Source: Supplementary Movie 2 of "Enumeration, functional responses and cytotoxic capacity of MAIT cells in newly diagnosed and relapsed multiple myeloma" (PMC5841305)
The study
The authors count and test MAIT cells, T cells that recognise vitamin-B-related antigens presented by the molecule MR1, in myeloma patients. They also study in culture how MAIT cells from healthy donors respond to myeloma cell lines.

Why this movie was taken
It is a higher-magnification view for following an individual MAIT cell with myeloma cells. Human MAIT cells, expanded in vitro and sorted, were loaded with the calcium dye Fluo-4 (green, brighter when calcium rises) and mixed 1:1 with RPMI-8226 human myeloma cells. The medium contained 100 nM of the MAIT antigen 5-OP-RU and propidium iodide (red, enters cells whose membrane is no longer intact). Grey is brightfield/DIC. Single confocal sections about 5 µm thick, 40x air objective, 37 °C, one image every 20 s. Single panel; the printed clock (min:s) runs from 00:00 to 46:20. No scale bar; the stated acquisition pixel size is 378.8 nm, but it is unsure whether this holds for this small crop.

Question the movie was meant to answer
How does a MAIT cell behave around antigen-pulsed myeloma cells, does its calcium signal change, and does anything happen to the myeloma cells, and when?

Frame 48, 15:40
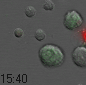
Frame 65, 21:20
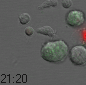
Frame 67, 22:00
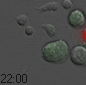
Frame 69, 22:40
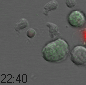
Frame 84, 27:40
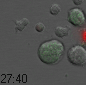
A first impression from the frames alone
Two different whole-cell green rises in the target, about 21 and 9 minutes before blebbing. Seen: a doubling within 20 s at 10:40, then a slower rise from about 23:00 that peaks at 24:00-25:00 and lasts minutes. Propidium iodide stays out and the upper myeloma cell stays steady. Known: perforin can cause brief, repairable calcium entry, and sublethal hits can add up. Inference: the fast event resembles a pore-type hit and the slow one store release or stress signalling, so they may have different causes. The identity of the dye in the target is not proven.

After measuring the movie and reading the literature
Attacked cancer cells flash green before dying
In the two close-up MAIT movies, all three myeloma cells seen being killed (3 of 3) lit up green across the whole cell well before they blebbed, which fits a brief membrane hit known from other killer T cells, but neither the cause nor the dye in the myeloma cell was tested.

What could not be tested comes first: no perforin or MR1 block, no sensor in the myeloma cells, no antigen-free movie and no raw dye counts are available. Cause is therefore inferred.

Killer lymphocytes punch brief pores in a target; calcium enters, the membrane is repaired, and granzymes kill. Does this myeloma cell show such a hit?

Both green rises are real in this one cell. At 10:40 green doubles within one 20 s frame (17.8 to 34.0, baseline sd 1.05), evenly over the outline, and decays in about three minutes. From 23:00 a second rise of about 45% builds over a minute and ends near 27:00. The two other myeloma cells show nothing of this size, although the upper one is 28% up in the flash frame.

The first reader said propidium iodide stays out. Bright staining does, but faint red goes up near both rises (0.29 to 0.50, then to 0.73-0.86). This is weak evidence: it is below one grey level, drift fits almost as well in the first half, and the lower-right cell shows a chance step larger than the first one. It hints that the second rise may also be a hit; two different causes are neither shown nor excluded.

The fast rise repeats in Movie 4, in both attacked targets: 04:43, while the touching neighbour stays dark, and 61:51, when that neighbour is attacked. That makes 3 of 3 MAIT-attacked targets in two movies. The single NK target has no one-frame flash, only a faint unresolved rise; Movie 1 could not be scored. Lags to the paper's blebbing times are 25, 27 and 28 min, but shapes change earlier by eye, so I claim no fixed delay.

The passages read and Fig. 7 do not report a target rise. Fig. 7C prints both Movie 4 flashes; the second is labelled a MAIT flux although green fills the myeloma cell.

The kind of event is known: perforin-dependent, serial, roughly 30 s calcium events in CTL targets (PMC8410835). What is left as new is the MAIT-myeloma case and the possible relabelling of one published frame. GCaMP-expressing myeloma cells with perforin-deficient or MR1-blocked MAIT cells would decide it.

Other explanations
1) MAIT cell spread over or under the target (15%): the authors' label at 61:51. For: MAIT cells are green and on the target, and mix into the Movie 4 decay. Against: added green fills rim and core alike; in Movie 4 the compact MAIT signal is separate from the flash. 2) Focus, laser or display artefact (5%): texture index goes from about 0.066 to 0.073-0.079 at frames 33-35 and the upper cell is up 28%, so a small contribution is possible; a doubling confined to one cell is not explained. 3) Store release, death-receptor or stress signalling (for the slow rise 40%): for, about 60 s rise without a sharp peak; against, the larger red rise comes at this time. The slow rise cannot be assigned. 4) Spontaneous myeloma calcium spikes (10%): none this large in the 2 other cells in the main movie, but that is few cells. 5) Red rise is drift, slow leak or endosomal PI (50% for the red alone).

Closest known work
PMC8410835 (Weigelin 2021, opened) is nearest: CTL contact gives perforin-dependent calcium events in GCaMP6s targets, median 30 s, serial at median 4 or 18 min, before additive death. Same: brief target rise after effector contact, a second rise 13 min later, then death. Differs: mouse CTL, encoded sensor and perforin knockout there; human MAIT cells, incidental dye and no block here. Left as new: only the MAIT and myeloma case (3 targets) and the possible relabelling of one published flash. PMC10533871 (opened): gamma-delta T killing; no target calcium in the passages returned. PMC6881447 (opened): perforin and killer-cell membranes; cites Lopez 2013 'Perforin forms transient pores', which I did not read. PMC3171411 and PMC7681101: abstracts only. MAIT searches found no single-cell target calcium record.

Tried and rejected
First tracker drifted onto the red cell after about frame 75; replaced. First Movie 4 ROI for target 1 sat at the cell's lower edge; redone. Rejected for the flash: saturation, whole-frame gain, MAIT-sized local source. Movie 4 red unusable (chroma compression gives negative values). Movie 1 flash search uninformative. Dropped from my first version: a narrow 22-28 min window, and the statement that the NK target shows nothing.

